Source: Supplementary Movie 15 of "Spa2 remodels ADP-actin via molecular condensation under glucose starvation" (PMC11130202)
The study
The authors ask how the actin cytoskeleton of budding yeast is reorganised when cells run out of energy, and what Spa2, a scaffold protein of the polarisome at the bud tip, does in it. They combine live yeast imaging with tests on purified proteins and Spa2 fragments.

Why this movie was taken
It is part of the test-tube description of one fragment, Spa2(1-535), which includes an intrinsically disordered region (residues 1-281). There are no cells and no actin here: recombinant protein, made in E. coli, is at 5 µM in 20 mM HEPES, 50 mM KCl, pH 7.4. It is a single panel in transmitted light, so grey levels show optical contrast, not a fluorescent marker. The round objects are droplets of the Spa2 protein. Red scale bar 5 µm. No clock is printed and the frame interval is not stated; the file has 25 frames.

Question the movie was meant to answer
How do the protein droplets behave over time, in number, size, shape and position?

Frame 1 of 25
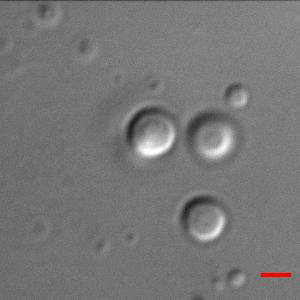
Spa2(1-535) has separated from its buffer into two coexisting phases: round, protein-rich droplets and a dilute solution around them. In yeast, Spa2 is a scaffold that gathers polarisome proteins at the bud tip. Here the fragment is alone, with no actin, partners or crowding agent listed, so the droplets must come from Spa2 molecules binding one another, probably through many weak contacts in which the disordered residues 1-281 may take part. The contrast arises because dense protein bends light more than buffer does.

Demixing is already well advanced. Three droplets have reached about 7 to 8 µm across, alongside smaller ones of roughly 3 to 4 µm and faint ones lying in other focal planes. Their smooth, circular outlines suggest that interfacial tension shapes them, as in a liquid, although one frame cannot exclude a gel that set after rounding up. The leftmost large droplet has a lopsided bright lower edge and a blurred halo, possibly from another droplet above or below it.

The two upper large droplets sit close together but remain separated by a narrow strip of buffer. The test is what happens on contact: liquid droplets should fuse and relax into a larger sphere, whereas solid ones would stick and keep their shapes.

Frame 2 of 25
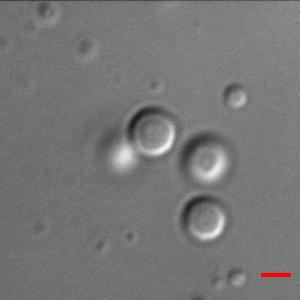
Some Spa2 droplets are drifting through the buffer while others stay put, and none has fused. The right-hand large droplet has travelled about 4 µm toward the lower one, leaving a gap of 1 to 2 µm, with little change in size or roundness. The left and lower large droplets have barely moved and may be resting on the glass, since dense condensates commonly settle; the mobile one has softer edges, so it probably lies at another height.

The lopsided bright edge noted earlier is now explained: a strongly defocused droplet overlapped the left one and has since slid out beside it. The left droplet looks evenly rimmed, so this was passage at a different depth, with no sign of merging or splitting.

The two movers took different directions, which argues against uniform flow. Diffusion or local convection could carry them, but the unknown frame interval prevents a choice. The contact test of liquidity is still pending.

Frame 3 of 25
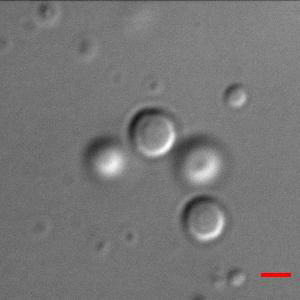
The free Spa2 droplets are moving through the depth of the buffer as well as sideways, and they remain separate bodies. The droplet that slid out beside the left one has travelled about 2 µm farther away. It is also sharpening, with a dark edge now visible, so it is approaching the focal plane, possibly by settling. The right-hand mobile droplet has shifted about 1 µm back toward the left one and become blurrier, so it is moving out of focus. Their outlines nearly meet in projection, but the left droplet keeps a sharp, circular rim with no neck. They are probably at different depths, so this is not yet a contact test.

The smaller droplets have stayed in place, although free small droplets should diffuse faster than large ones. They are therefore probably attached to the glass, as the two stationary large droplets may be. A faint blur near the upper edge may be another droplet, well out of focus.

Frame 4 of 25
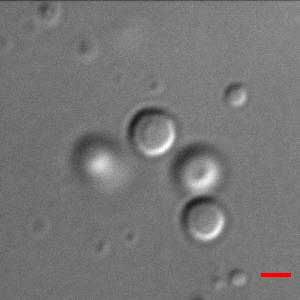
The free Spa2 droplets keep wandering in three dimensions, and still none has fused. The left mobile droplet has moved about 1 to 1.5 µm farther from its fixed neighbour and lost its sharp edge, so it has gone back out of focus. This reversal weakens my suggestion that it was settling; Brownian motion or weak convection fits better. A faint glow beside its lower edge may be a second droplet at another depth, but could be blur.

The right mobile droplet has reversed too, returning about 1.3 µm toward the lower large droplet until their outlines touch in projection. The lower droplet keeps its complete circular rim, with no neck or flattening. Because the mobile one is still defocused, it probably lies above or below, so this does not show that the droplets resist fusion.

The fixed droplets keep their size and position, so there is no measurable growth or shrinkage over this interval, consistent with slow exchange of net mass with the dilute phase.

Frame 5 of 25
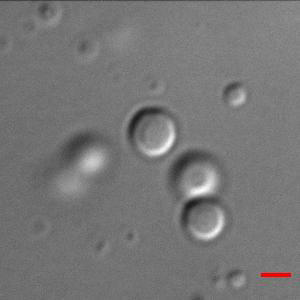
The right mobile Spa2 droplet has moved about 1 µm closer to the lower fixed one, and their outlines now overlap slightly in projection. Its rim has sharpened, so it is nearing its neighbour's depth as well. Where they meet, its lower edge looks straighter, but the lower droplet's dark upper edge probably overlies it, so this is not proof of flattening. Both bodies remain distinct, with no open neck or joint outline, and the lower one has not been displaced. They may be touching with a thin buffer film still between them, or still be stacked at slightly different heights; a liquid pair can pause at that film before it drains and fusion begins.

On the left, the faint glow now lies on the other side of the mobile droplet, supporting a second droplet deeper out of focus. If it is the same one, it travelled about 7 µm, far more than its neighbour, perhaps because it is farther from the glass or in a different local flow. The fixed large droplets are unchanged in size.

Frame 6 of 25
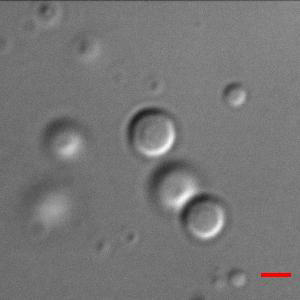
The right mobile Spa2 droplet has moved around its fixed lower neighbour instead of merging with it. It travelled roughly 3 to 4 µm, about 30° around the neighbour's edge, while the distance between their centres stayed near 7 µm. The straight bright edge turned with it and still faces the neighbour. This could mean the pair touch weakly and slide, with a buffer film blocking fusion, but a droplet passing at a slightly different height could look the same. The lower droplet remains circular and in place.

The deeper droplet on the left now stands clearly apart from its companion, confirming that they are two bodies. Both moved about 4 to 5 µm, and the companion sharpened. All the free droplets shifted leftward while the fixed ones stayed put, so stage drift is excluded and a shared buffer flow, on top of diffusion, now looks more likely than I suggested earlier.

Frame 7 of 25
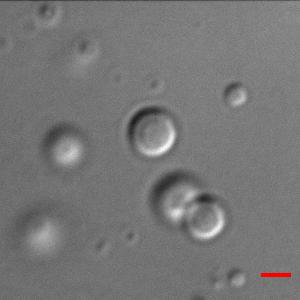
The mobile Spa2 droplet has moved about 1.5 µm farther over its fixed lower neighbour, so their centres are now only about 5.5 µm apart, less than their combined radii. Where they overlap, the neighbour's dark upper-left rim has faded and the straight bright edge has broken up. An opening fusion neck could do this, but so could two intact droplets at different heights, because a bright and a dark edge superimposed cancel in this type of contrast. I favour stacking: the mobile droplet is still defocused, and the fixed one keeps its position and otherwise circular rim, with no joint outline. This weakens my suggestion that the pair were sliding along each other at the same level.

The free droplets all drifted toward the lower edge, by about 1 µm for the left companion and 4 to 5 µm for the deeper one, while the fixed droplets stayed put. That supports a shared flow, probably faster at some depths, with diffusion added.

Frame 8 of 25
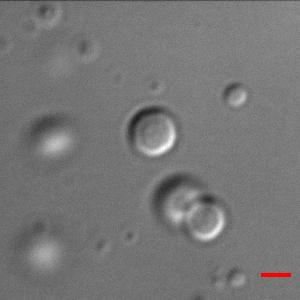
The two Spa2 droplets on the right overlap further but still show no sign of merging. The mobile one has moved about 0.7 µm farther across its fixed neighbour, bringing their centres to roughly 4.8 µm apart. The neighbour keeps its place and near-circular rim, with a bright edge still traceable inside the overlap and no shared outer contour. This strengthens stacking at different heights, although slow fusion is not excluded, and the contact test remains open.

The free droplets differ in this interval: the left companion went about 2.6 µm up and leftward and lost focus, the deeper one continued about 3 µm downward, and a faint body near the top moved about 3 µm leftward. Yet the companion and the upper body have gone leftward at every step so far, as the mobile droplet did while approaching its neighbour. Independent random walks would rarely agree so consistently, so a weak shared flow that varies with depth probably carries these droplets, with diffusion added. In still water, droplets this size would need tens of seconds to diffuse 3 µm. The companion's blur is elongated, but defocus, movement during exposure or an overlapping droplet could cause that without true deformation.

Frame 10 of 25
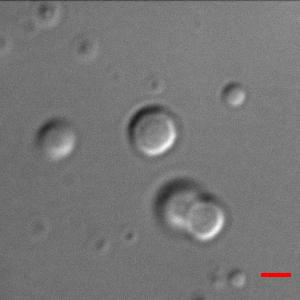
The right-hand Spa2 droplets have probably begun to join. The mobile one has moved only about 0.5 µm farther across its fixed neighbour, but the overlap no longer looks like two intact droplets at different heights. Stacking should lay the neighbour's dark upper rim and the mobile droplet's bright lower rim across each other as a strong double band; that band is missing although the overlap has grown, and only a faint trace of the neighbour's rim remains. An opening neck, replacing two protein-buffer surfaces with continuous protein, would remove both rims. Rounding has scarcely started: the outline still has two lobes, neither lobe is clearly pulled out of shape, and the fixed one has not moved. Because the mobile droplet may also be changing height, the moment of contact cannot be fixed exactly.

The left companion has come back toward focus, first sharpening and then blurring slightly, with a round outline about 6 µm across. Its earlier elongated blur was thus not lasting deformation. The deeper droplet drifted toward the left edge and then disappeared, as did the faint body near the top. They probably left the imaged volume, since nearby droplets show no growth that would indicate uptake, and dissolution this quickly would be surprising while small droplets persist.

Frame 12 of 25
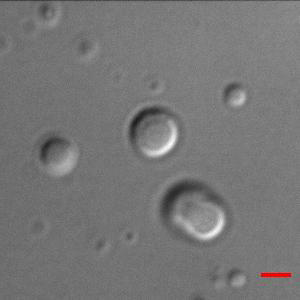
The right-hand Spa2 pair is now coalescing as two liquid droplets would. The pair has shortened by roughly 1 µm as the upper lobe moved inward, the notches between the lobes have nearly filled, and the fixed droplet's rim has faded inside the overlap, leaving a smoother, nearly continuous oval. A widening neck driven by interfacial tension would do this. The gradual change would suggest viscous protein, but the unknown interval prevents a rate estimate.

Two stacked droplets overlapping this closely should show two full rims crossing inside the outline, and they do not; only a faint internal trace remains. The far end of the fixed droplet has not moved, perhaps because it is held by the glass. Full fusion should end in one sphere about 9 µm across.

The left companion drifted about 3 µm downward, still round and similar in size, so it remains free and separate.

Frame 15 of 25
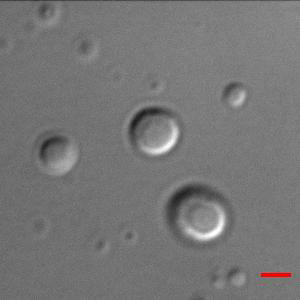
The right-hand Spa2 pair is now rounding up into one droplet, as coalescing liquids should. Its long axis has shrunk from roughly 11 to 10 µm while its short axis has widened from about 8 to 9 µm, and the waist filled out before the outline became nearly circular. Passing stacked droplets would shorten the pair without widening it, so fusion is now the clear reading. The size is also close to that expected if two droplets of 7 to 8 µm pool their volume.

Interfacial tension probably drives the relaxation against the viscosity of the protein phase. The far edge of the fixed droplet has held its place, perhaps pinned to the glass, so most protein shifted toward it. A faint inner ring could be a contact footprint on the glass or refraction; the unfused large droplet shows one too, so the ring need not be a boundary left by fusion. Complete mixing is not shown.

The left companion has almost stopped moving and may have reached the glass, whereas the other large droplet is unchanged.

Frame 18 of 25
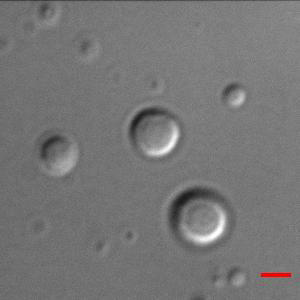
The fused Spa2 droplet has nearly finished rounding up and is settling into its low-energy shape. Its long axis has shrunk slightly, from about 9.8 to 9.4 µm, while its short axis widened a little, leaving a nearly circular outline close to the size expected if the two parent droplets pooled their protein. These changes are small beside those of the previous interval, as expected when interfacial tension has little excess surface left to remove.

The lower edge has advanced by about 0.5 µm and the upper edge has followed by about 0.4 µm, so the whole droplet has shifted as well as rounded. My suggestion that the far edge was pinned to the glass therefore looks too strong; any attachment must let the droplet slip or spread. The faint inner ring remains, as in the unfused large droplet, so it says little about the fusion, and this contrast cannot show whether the Spa2 molecules have mixed.

The other droplets, including the left companion, hold their size and place, consistent with resting on the glass and with little net ripening over this time.

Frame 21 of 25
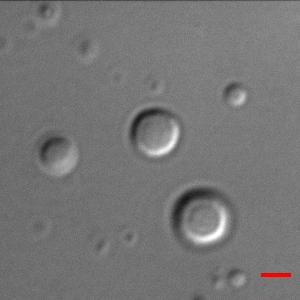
The fused Spa2 droplet has essentially reached its resting shape. It is still a single, nearly circular body about 9 µm across, and it has not elongated, re-formed a waist or separated, which strengthens the case for coalescence. Its left and right edges have both moved about 0.3 to 0.4 µm the same way while its width stayed within 0.1 µm, so the droplet has slid slightly as a whole rather than relaxed further. Marks on the glass did not move with it. The droplet is therefore held only loosely, either resting on a slippery surface or just above it.

The faint inner ring persists. Its near-central position, and the presence of a similar ring in the unfused large droplet, fit a contact footprint on the glass or refraction better than a leftover boundary between the parents.

The other droplets keep their number, size and nearly their positions. No further contacts occur, and net protein transfer between droplets is too slow to detect here.

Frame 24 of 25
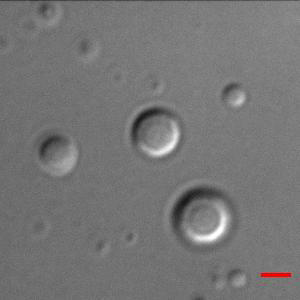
The Spa2 droplets have reached mechanical rest in shape: the fused one stays single and nearly circular, about 9 µm across. Its opposite edges wander together by up to about 0.3 µm, first back and then forward again, so the whole droplet jiggles while its width stays constant. With no excess surface left to remove, interfacial tension has nothing further to drive, and only thermal or weak flow-driven motion remains.

The faint inner ring is stable. A protein boundary inside a liquid would be expected to fade, so this favours a contact footprint or refraction, although transmitted light cannot show whether the two parents' molecules have mixed.

The other droplets, small ones included, keep their size and stay close to their places. The left companion also stays put, consistent with attachment to the glass. Without new contacts, coalescence has stopped, and any ripening through the dilute phase remains too slow to see.

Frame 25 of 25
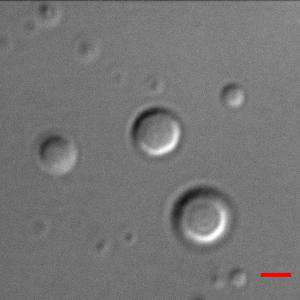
The Spa2 droplets stay at rest through the last interval. The fused droplet is still single and nearly circular at about 9 µm, its faint inner ring persists, and the other large droplets keep their size. One small droplet beyond the large ones shifted by about 0.2 µm while the other small ones stayed within 0.1 µm, so at least that one is held loosely or floats just above the glass. Across the movie the unfused large droplet has also crept by about 0.6 to 0.7 µm although the smallest bodies around it did not move; firm attachment, as I suggested early on, looks too strong for both.

Over the whole movie, one contact ended in rounding up to roughly the pooled volume, which supports liquid-like Spa2(1-535) droplets with interfacial tension driving their shape. One event without a known time scale gives no viscosity, and transmitted light cannot show molecular mixing; photobleaching recovery would test that. Because no actin or partners were present, this fragment can condense and coalesce by itself, but whether Spa2 does so in yeast is not tested here.

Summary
Spa2(1-535) alone in buffer forms a protein-rich phase, probably through many weak contacts between molecules, and interfacial tension keeps its droplets round. Demixing was complete enough at frame 1 for three droplets of about 7 to 8 µm plus smaller ones. Some droplets stayed nearly in place, probably loosely on the glass, while others wandered sideways and in depth. Up to about frame 9 the wanderers shared one sideways direction at almost every step, so a weak flow probably carried them, with diffusion added. From frames 3 to 5 a mobile droplet approached a fixed one, and through frames 6 to 8 it overlapped it as two intact bodies, probably at different heights. By frame 10 the rims inside the overlap were disappearing, the likely start of joining, and by about frame 12 the waist had filled. By frame 15 the pair had shortened and widened, and by frame 18 it was one nearly circular droplet about 9 to 9.5 µm across, close to the parents' pooled volume. It kept that shape through frame 25, sliding slightly as a whole. Another wanderer came to rest near frame 13. Times are frame numbers because the interval is unknown.

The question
The movie answers partly. The droplets stay round and move until they settle, and when two meet they can coalesce into one larger round body (separate in frame 1, touching in projection in frame 5, overlapping in frame 8, joining in frames 10 to 12, single in frame 18, unchanged in frame 25). The number falls by one through this fusion; other losses were defocused droplets that probably left the imaged depth. Unfused droplets show no clear growth or shrinkage. This supports liquid-like behaviour, but from one event. The exact moment of contact, between about frames 8 and 10, is hidden by overlap, and without a frame interval neither fusion speed nor viscosity can be measured.

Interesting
First, the pair overlapped for several frames before rounding up. Through frame 8 the overlap looks like two intact droplets seen one over the other, so a height difference explains most of the apparent delay, and it need not mean resistance to fusion. A draining buffer film or a surface barrier could still have added to it. Confidence is moderate; fast confocal stacks or bringing droplets together with optical tweezers would decide.

Second, the fused droplet's centre lies nearer the fixed parent than the midpoint of the pair, so adhesion to the glass probably held that parent while the other's protein flowed in. The hold must be weak, because the fused droplet and the unfused large one later crept by up to 0.4 to 0.7 µm while tiny bodies on the glass stayed still. Confidence is low to moderate; repeat on passivated glass and measure contact angles. An inner ring is also visible in unfused large droplets, so it is unlikely to be a scar of fusion; a glass footprint or refraction is more likely.

Third, small droplets persist beside large ones without visible ripening. Low Spa2 solubility in the dilute phase, low interfacial tension or simply a short movie could explain this. Confidence in the cause is low; hours-long timed imaging, dilute-phase concentration measurements and photobleaching recovery would help.

